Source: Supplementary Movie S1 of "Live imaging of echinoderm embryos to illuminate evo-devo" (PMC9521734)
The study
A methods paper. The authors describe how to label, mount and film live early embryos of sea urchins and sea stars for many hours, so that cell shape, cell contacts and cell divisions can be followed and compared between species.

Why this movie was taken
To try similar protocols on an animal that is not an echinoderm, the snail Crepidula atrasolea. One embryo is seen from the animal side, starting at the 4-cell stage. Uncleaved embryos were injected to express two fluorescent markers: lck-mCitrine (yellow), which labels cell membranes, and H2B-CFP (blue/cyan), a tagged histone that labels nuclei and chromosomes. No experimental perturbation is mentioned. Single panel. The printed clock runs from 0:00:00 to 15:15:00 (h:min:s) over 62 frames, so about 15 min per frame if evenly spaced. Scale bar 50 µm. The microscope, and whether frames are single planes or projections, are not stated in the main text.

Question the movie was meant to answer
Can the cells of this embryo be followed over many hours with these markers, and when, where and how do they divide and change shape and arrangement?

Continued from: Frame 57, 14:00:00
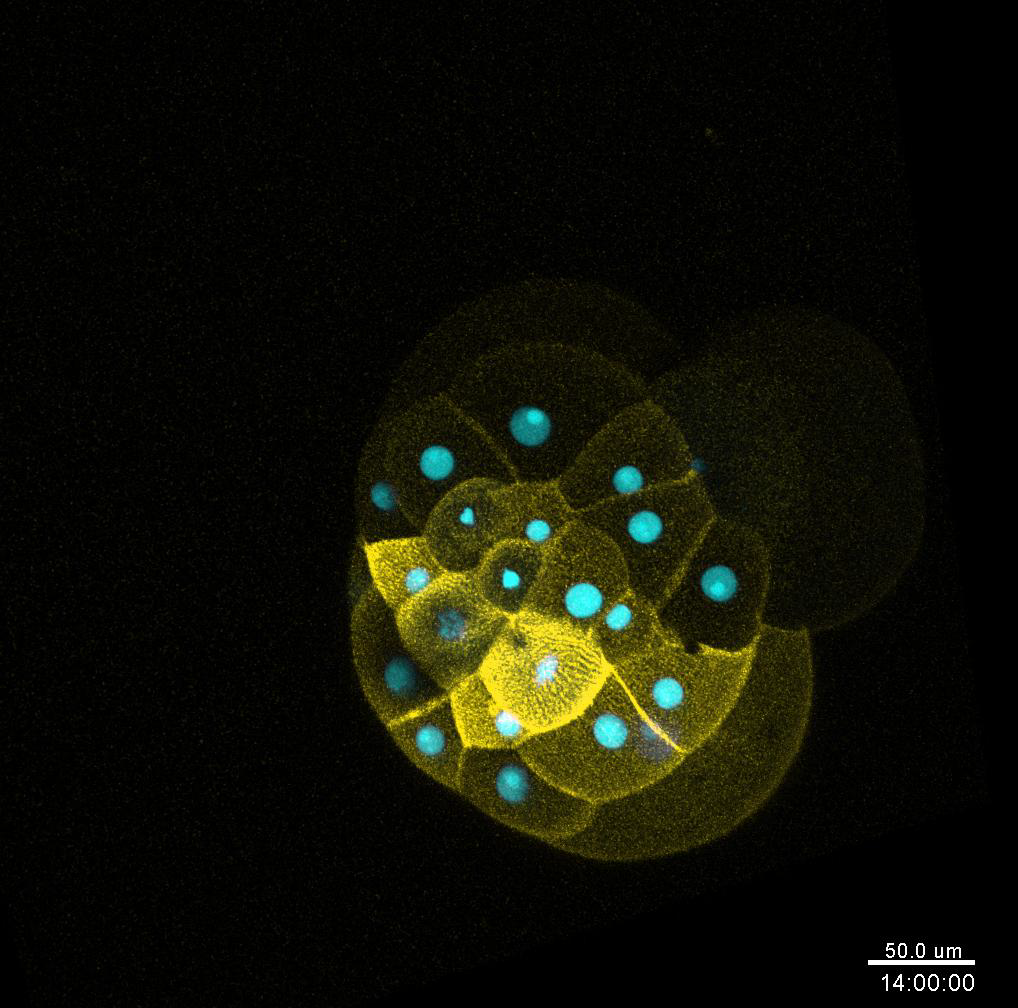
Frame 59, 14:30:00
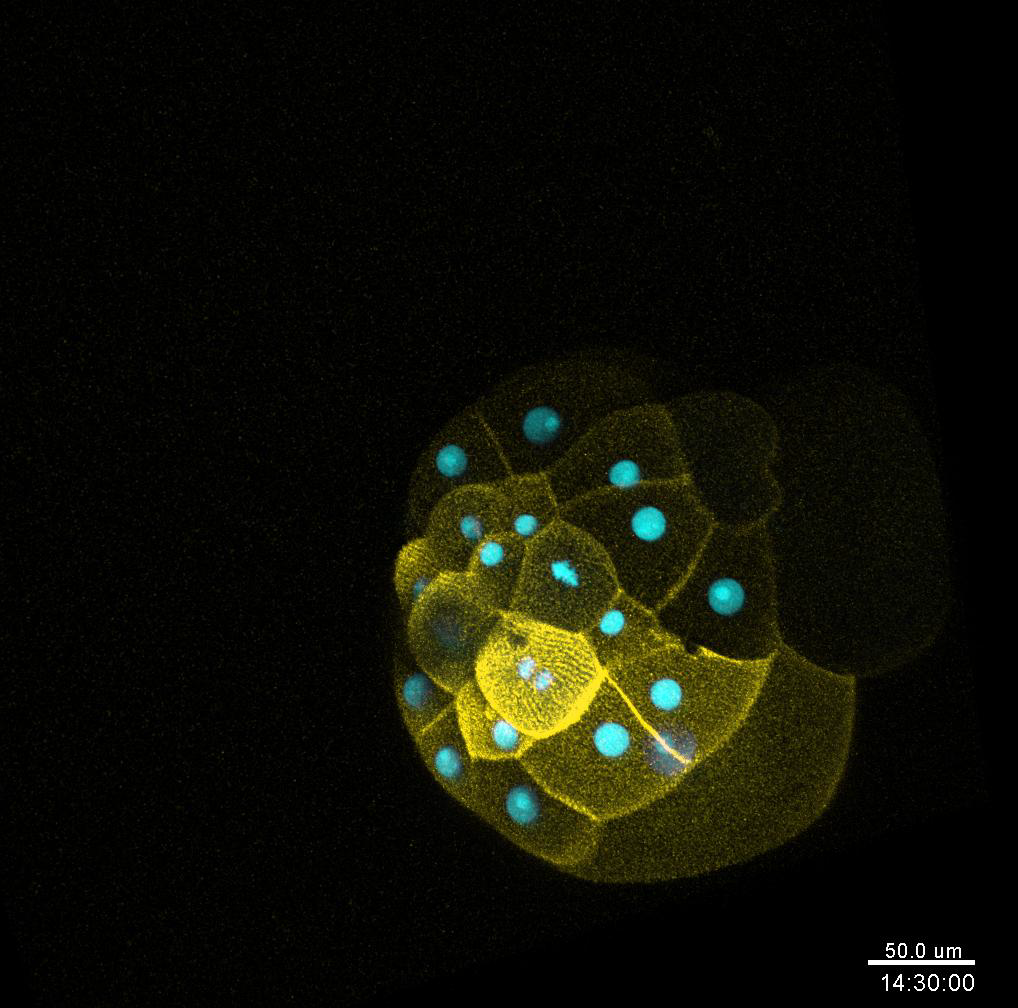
The bulging weakly labelled macromere buds off a new cell. By 14:15 a clear, lck-outlined lobe, about 45 by 60 µm where exposed, stands where its chromosomes had condensed, and by 14:30 the face toward the macromere is notched, perhaps a brief cortical buckling. Neighbouring nuclei shift by only about 5 µm as it appears, so rolling alone is an unlikely explanation. The lobe lies on the counterclockwise side of the macromere, opposite its third-quartet micromere, fitting the expected return to sinistral tilt. Lck strands reappear on the macromere beside it, as at the earlier buddings. It is probably mesentoblast 4d, the source of mesoderm and some endoderm in *C. fornicata* (PMC3724503), though no chromatin is visible in it yet.

The inner first-quartet divisions also move on. The leader's two daughters return to interphase: their chromatin expands into smooth nuclei, and the small animal-pole cell loses its roundness and wedges among its neighbours. The brightest strongly labelled cell reaches anaphase by 14:30, about 45 min behind the leader, with sets about 10 µm apart and the outer set counterclockwise, again fitting dextral tilt. The fourth cell's nucleus becomes a metaphase-like bar; it also divided last at 7:45, so its lag probably persists through the lineage. The other strongly labelled cell's H2B fades, probably with depth. In the anaphase cell, the dark spot lies off the chromosome-separation axis, further weakening my centrosome reading.

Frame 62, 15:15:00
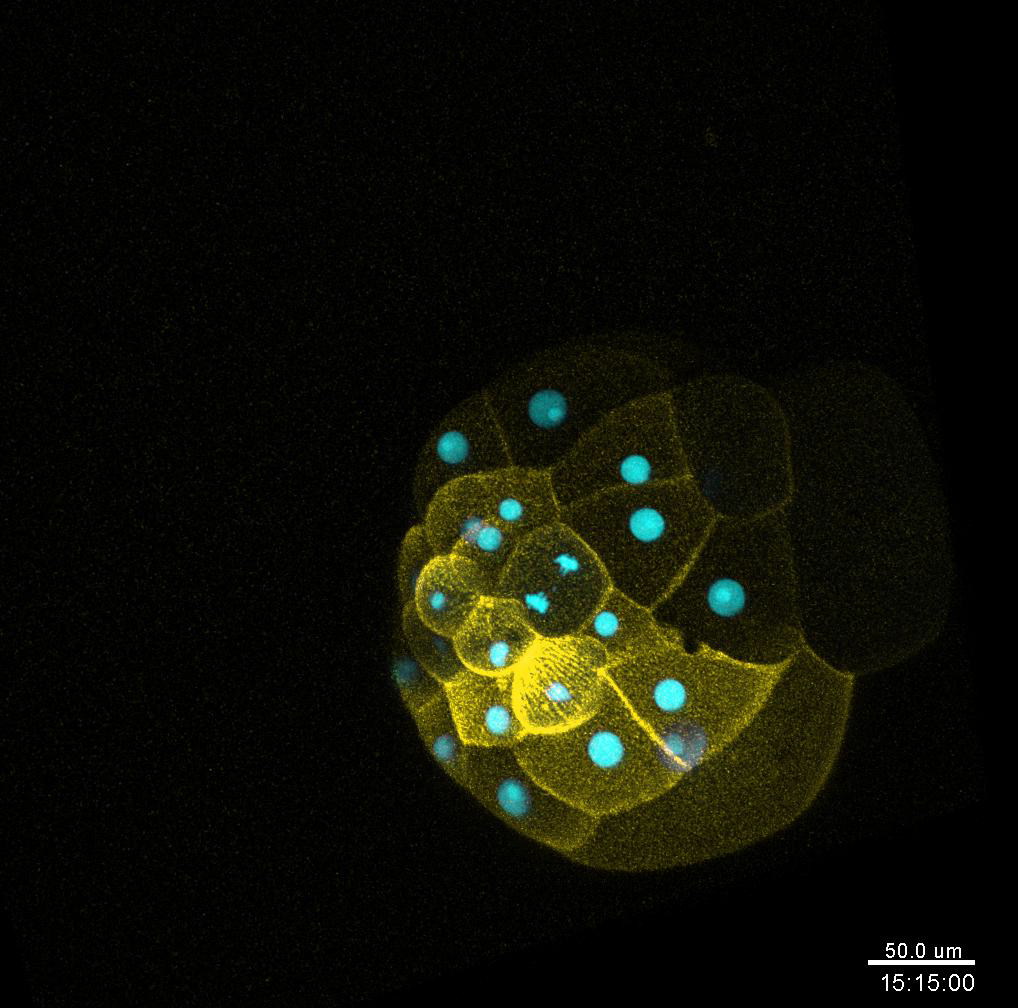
The inner first-quartet divisions are nearing completion, bringing the embryo to about 28 cells if the probable mesentoblast is counted. The brightest cell cleaves by 14:45, and its daughters' chromatin then expands as nuclei re-form. The other strongly labelled cell shows two faint chromatin masses at 14:45 and is cleaved by 15:00 into a small rounded inner daughter with compact H2B and a fainter, deeper outer one, so its earlier H2B fading was at least partly depth. The slowest cell holds its metaphase-like bar until 15:00, then reaches anaphase by 15:15, with sets about 23 µm apart and no furrow. It is now about 1.5 h behind the leader, double its previous-cycle lag. Outer chromosomes lie counterclockwise in these lineages, fitting dextral tilt.

Lck striations persist in the brightest outer daughter, fanning from its contact with its sister, which favours membrane folds drawn toward the furrow. Only the inner daughter keeps an obvious dark spot, further evidence against a centrosome.

The notched lobe has become a smooth, bordered cell by 14:45, and a faint H2B patch appears at its inner end at 15:00–15:15, probably its nucleus re-forming at depth. With the macromere's preceding mitosis, this makes 4d the best reading. Other visible quartet nuclei, and the large nucleus beneath the strongly labelled second-quartet cells, stay in interphase, as expected if only 3D divides early.

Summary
This snail embryo builds an animal cap by repeated unequal spiral cleavage. Large, yolky macromeres, with their nuclei near the animal pole, bud clear micromeres with alternating tilt: dextral first quartet (8 cells, 2:30), sinistral second (12 cells, 6:00) and dextral third (20 cells, 9:45–10:00), about every 3.5 h. The micromeres keep their own clocks. The first quartet split into larger inner cells and small turret cells by 8:00 (16 cells), and the second quartet then divided (24 outlined cells, about 10:30). From 11:00 visible nuclei stayed in interphase, until the first-quartet inner cells resumed mitosis at 12:45. From 13:00 one weakly labelled macromere entered mitosis alone among those visible, and by 14:15 it had budded a new cell on its counterclockwise side, probably mesentoblast 4d. By 15:15 the last inner cell was in anaphase, with about 28 cells present. Cells rounded in mitosis and indented softer neighbours, then flattened into straight shared borders, probably as cortical tension fell and adhesion increased. Four loosely joined spheres thus became a compact embryo with a broad micromere cap.

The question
Partly, and clearly for most animal-side cells. The paired markers show chromosome state, timing, division direction and daughter size: dextral first-quartet budding (2:00–2:30), sinistral second-quartet budding (5:45–6:00), unequal turret divisions (7:00–8:00), dextral third-quartet budding (9:15–10:00), second-quartet divisions (about 10:00–10:30), inner first-quartet divisions (12:45–15:15) and the lone macromere division (13:00–14:15). Rounding, flattening and compaction are followed throughout; compare 0:00 with 15:15. Deep macromere chromosomes, some second-quartet sister nuclei and final abscission are not resolved, and rolling late in the movie weakens some lineage links. Fifteen-minute intervals miss fast mitotic steps. If the lone division made 4d, its macromere marks the D quadrant and the weakly labelled pair would be C and D; until then A–D identities cannot be assigned.

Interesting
1. Two weakly labelled inner first-quartet lineages divided about 45 min apart around 7:00–7:45, then about 1.5 h apart by 15:15. This could be quadrant-specific cell-cycle control, or unequal marker load or light damage. The delay is well supported; its cause is not. Test: film many embryos with identified D quadrants, varying marker dose and light exposure.

2. Lck strands appeared on macromeres after each quartet's budding and again beside the probable 4d, fading after the first two, while striations persisted in one inner first-quartet lineage. They may be membrane folds storing surface after furrowing, or aster-aligned membrane. Recurrence is fairly certain, mechanism low confidence. Test: co-image actin and microtubules, do electron microscopy, and briefly perturb each cytoskeleton.

3. One macromere lost its nucleus to a diffuse H2B haze at 13:00, condensed its chromosomes and budded a bordered cell by 14:15. In *C. fornicata*, 3D alone divides early, protruding first and forming 4d in the sinistral direction, and 4d acts as the main embryonic organizer (PMC3724503). The match in protrusion, timing and tilt gives moderate to high confidence; bilateral division of the cell was not filmed. Test: film longer and through the full depth, and trace the cell with dye to see whether it makes paired mesentoblasts.

